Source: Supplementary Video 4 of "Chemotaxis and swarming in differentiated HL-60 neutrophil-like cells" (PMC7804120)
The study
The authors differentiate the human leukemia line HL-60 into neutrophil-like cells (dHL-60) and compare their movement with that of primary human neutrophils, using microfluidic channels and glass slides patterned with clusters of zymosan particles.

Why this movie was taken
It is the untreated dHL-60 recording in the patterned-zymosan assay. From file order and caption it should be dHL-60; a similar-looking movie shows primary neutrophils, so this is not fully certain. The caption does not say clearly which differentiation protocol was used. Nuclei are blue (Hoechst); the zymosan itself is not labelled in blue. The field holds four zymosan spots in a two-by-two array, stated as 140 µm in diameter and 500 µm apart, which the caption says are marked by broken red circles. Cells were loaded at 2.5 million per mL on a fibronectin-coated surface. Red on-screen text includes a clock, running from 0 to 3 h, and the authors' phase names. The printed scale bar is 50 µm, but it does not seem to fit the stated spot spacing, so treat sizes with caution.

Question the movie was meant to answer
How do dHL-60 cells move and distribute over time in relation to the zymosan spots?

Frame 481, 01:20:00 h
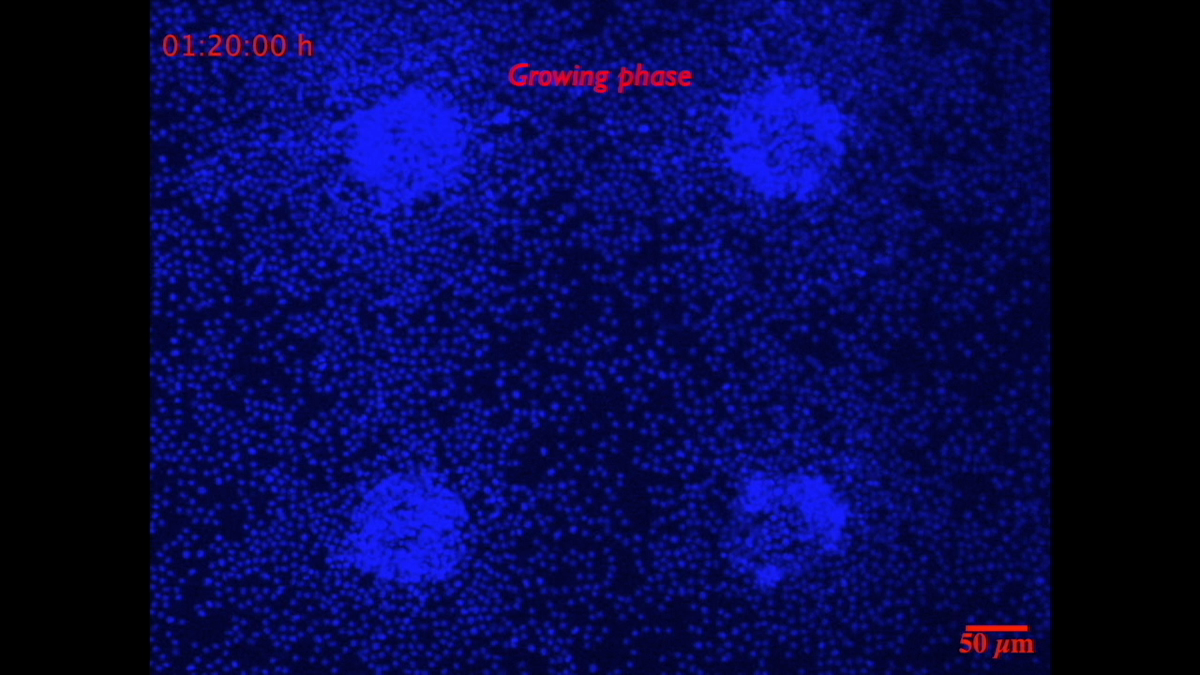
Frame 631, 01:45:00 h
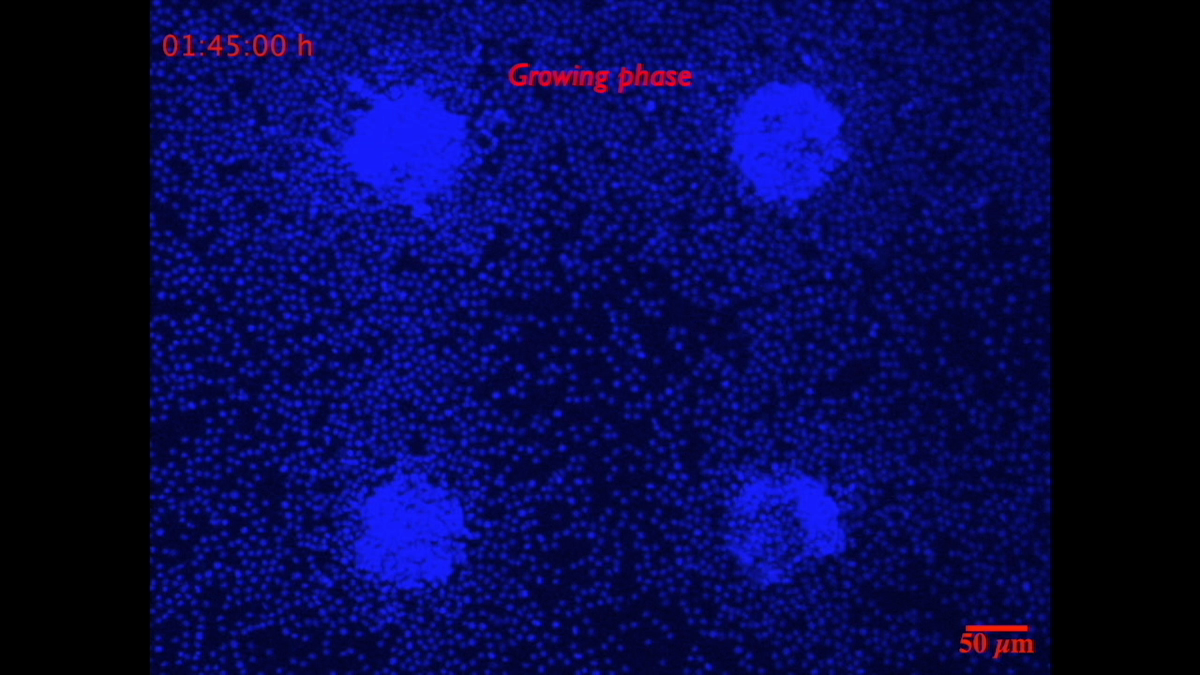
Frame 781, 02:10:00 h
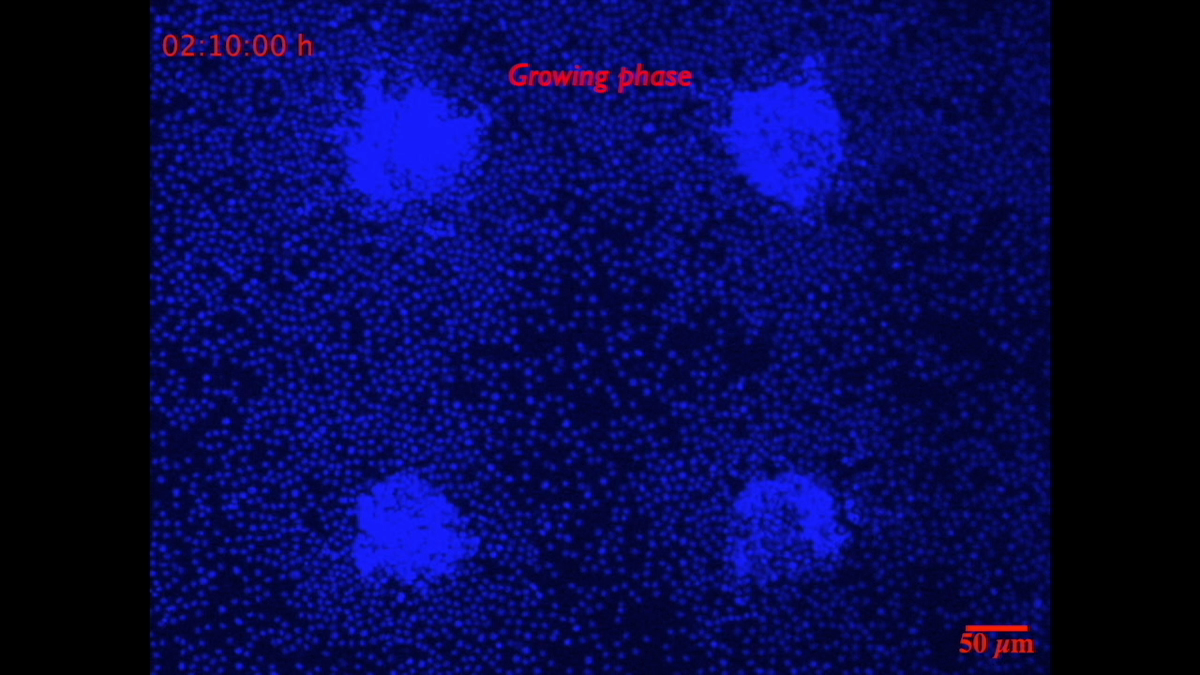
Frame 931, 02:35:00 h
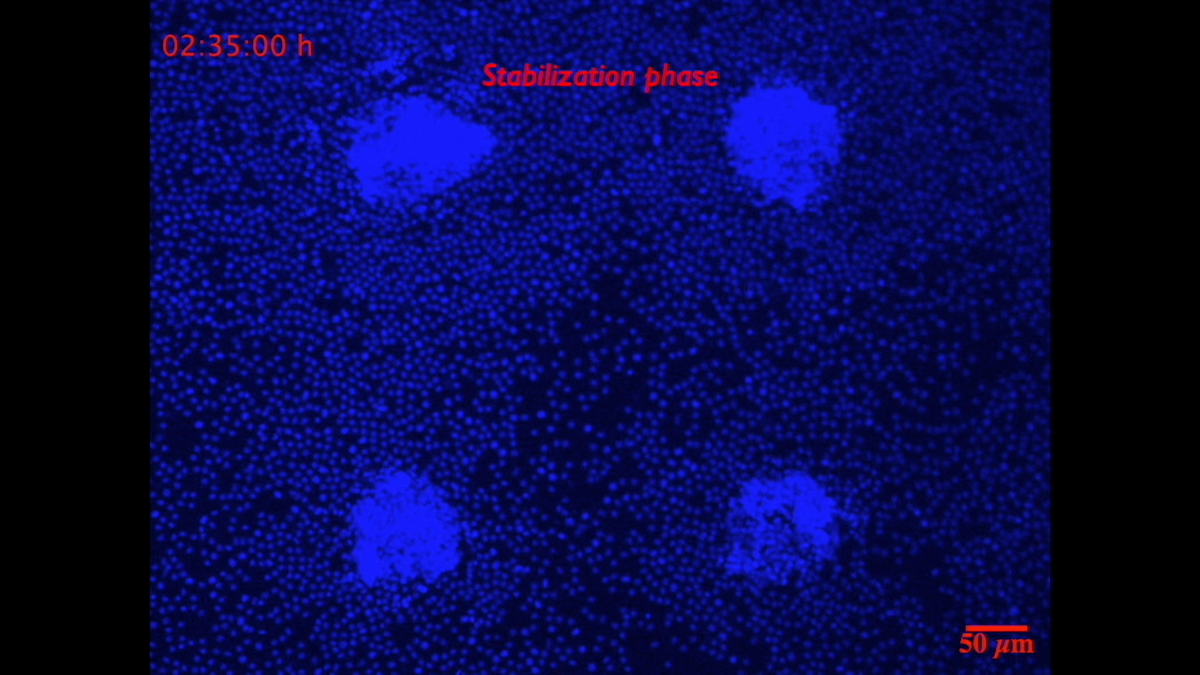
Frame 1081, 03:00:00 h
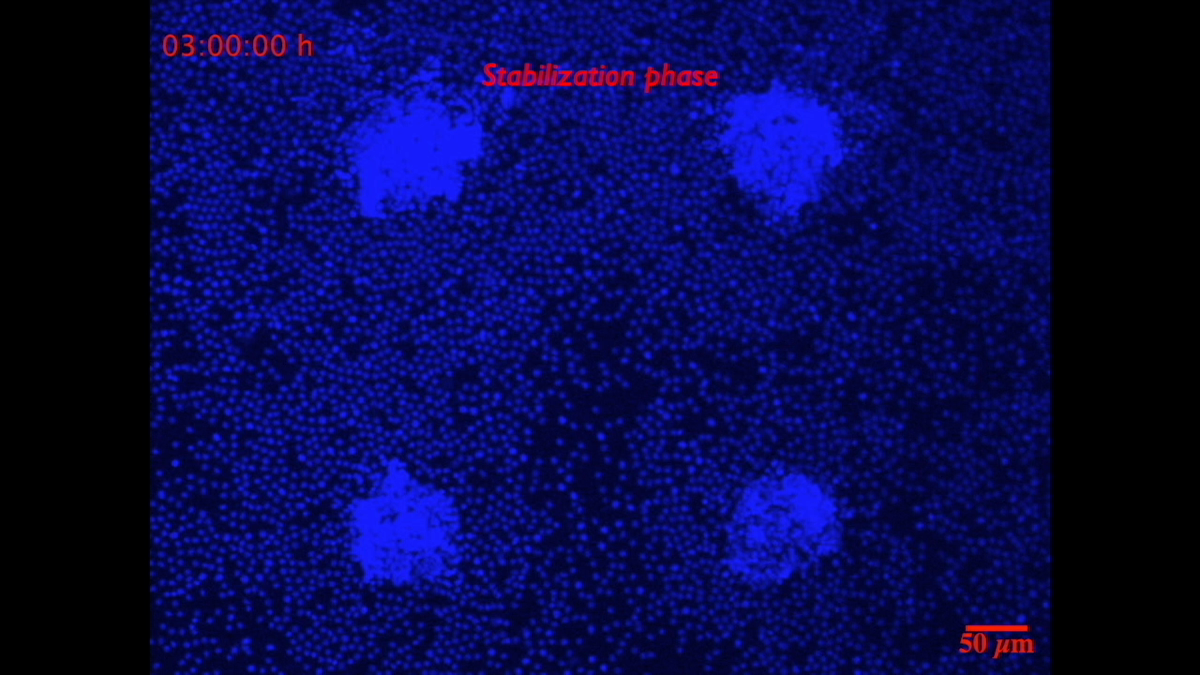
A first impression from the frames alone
Cluster footprints stop widening while the free-cell layer refills and halos fade. Seen: the upper clusters hold nearly fixed widths from about 60 min and the lower ones from about 80-95 min, yet single nuclei outside grow more numerous until the halos barely stand out at 3 h. Known: GRK2 desensitisation limits swarming in mouse neutrophils. Inference: with cells available nearby, recruitment or retention has switched off rather than run out of supply. Possible causes are occupied particles, fading attractant, receptor desensitisation, or cells leaving the clusters. The refilling may include reverse migration, which the background does not address.

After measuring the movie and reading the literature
Clusters stop growing, then bare ground refills
Neutrophil-like cells pile onto four yeast-particle spots for about 100 minutes, after which the crowded edges dim and the emptied ground between the spots fills again with single cells, though where those cells come from was not seen.

No cell was followed in this recording, so the origin of the refilling cells is inferred. The one analysis meant to show direction of motion failed its own control, and none of four other assay movies repeats the refill.

What is seen is sound. There are 37 images at five-minute steps. Three of four clusters stop widening at 60 to 80 min; the lower right keeps growing. At a stricter threshold all four cores go on filling until about 105 min. The gap between the spots loses cells until then (58.6 to 49.0 nuclei per 10^4 px) and afterwards regains them to 67.1. Away from the clusters free nuclei rise 17 to 20% between 1 and 3 h, mostly in the second half, and the rise after about 100 min is present in 4 of 4 quadrants. Stable nuclear brightness, sharpness, size and background rule out focus or dye as the cause.

The halos fade in brightness, not in countable cells. Rim fluorescence falls 8 to 15% in 4 of 4 clusters while rim counts are unchanged in 4 of 4. This could be overlapping cells thinning to one layer, or less diffuse glow; the dim background of the rim also falls.

I favour spreading from the crowded edges (about 55%). Core and rim lose 1.24 million units while the outer ground gains 1.47, and the field total changes by about 1% or less. Three results weaken this: the budget was not closed before 60 min, the field edge gains nuclei from 60 min on, ahead of the clusters dimming, and cores are clipped. Inflow from outside remains a serious rival (about 25%).

The first reader's interpretation is partly supported. Cells remain plentiful beside the spots, so growth did not stop for lack of neighbours. Desensitisation, fading attractant, covered particles and crowding are all untested.

The primary-neutrophil movie differs: clusters plateau, but nuclei gather near them while distant density stays flat. That is one movie per cell type.

The source paper already carries the main point. It says dHL-60 migrate in and out during stabilization and that nDdHL-60 aggregates shrink because cells leave; Figs 6c and 8b plot the plateau and slight fall. Self-limited swarming and dispersal are known in mouse and zebrafish. What remains is a modest measurement in one field: the gap empties, then refills, from about 100 min. Sparse second-colour labelling and a fresh target at 2 h would test source and cause.

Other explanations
1. Inflow from outside the field, about 25%. For: steady edge gain from 60 min (610 to 718 nuclei) while the interior is flat from 60 to 120 min (923 to 957). Against: after 120 min most of the gain is interior (957 to 1135, against 678 to 718 at the edge) and near-cluster light falls meanwhile.
2. Late settling from suspension, about 10%. For: settling is plain in the first 20 min (37 to 76 nuclei per 10^4 px) and the wells are open. Against: interior counts flat from 60 to 120 min; no late rise in S6-S8.
3. Focus, glow, dye or display effects, about 10%. They do not explain the counts, and in S6-S8 brightness climbs without counts rising; but glow may explain part of the halo dimming.
4. Cause of the stop: receptor desensitisation (GRK2 acting on LTB4R1 and CXCR2 in mouse; review), fading attractant, covered particles or crowding. None tested; the movie has no receptor, ligand or rechallenge data.

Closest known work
Nearest: PMC7804120 (source, opened). Same movie, plateau and statement of cells moving in and out; left as new is only the free-layer measurement (gap empties to 105 min, then refills; halo dims without losing countable nuclei).
PMC9038224 (review, passages read): GRK2-controlled desensitisation stops mouse swarms; zebrafish CXCR2 guides cells away from clusters. Mechanism tested there, not here.
PMC10777075 (passages read): mouse neutrophils on patterned targets, late cluster size limited via the pentose phosphate pathway; passages read do not treat a refilling free layer.
PMC8152805 (passages read): human leukocytes on patterned S. aureus targets; says the resolution phase is often not explored in detail.
PMC6856356 (abstract only): zebrafish Cxcr1/Cxcr2 trafficking, clustering versus dispersal.
PMC5646699 (start and stop signals in human swarming arrays): not in the open collection, so a close match there cannot be excluded.
PMC8648768 (title and references only): commentary on self-limited swarming.

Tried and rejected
Pair-displacement drift analysis: rejected. Synthetic shifts were recovered poorly (1.5 px outward returned as 3.8-5.5) and it failed to find inward motion in the growth phase; its late outward values (1.3-1.6 px per image at 160-270 px) are not used. Single-cell tracking was not attempted: nuclei sit about 9 px apart at 5-min steps. Nucleus counts inside cores were not used because cores are clipped. The claim that halo cell counts fall was tested and not found in 0 of 4 clusters. The claim of a closed cell budget was weakened on checking: it holds only after about 60 min and within the background uncertainty.

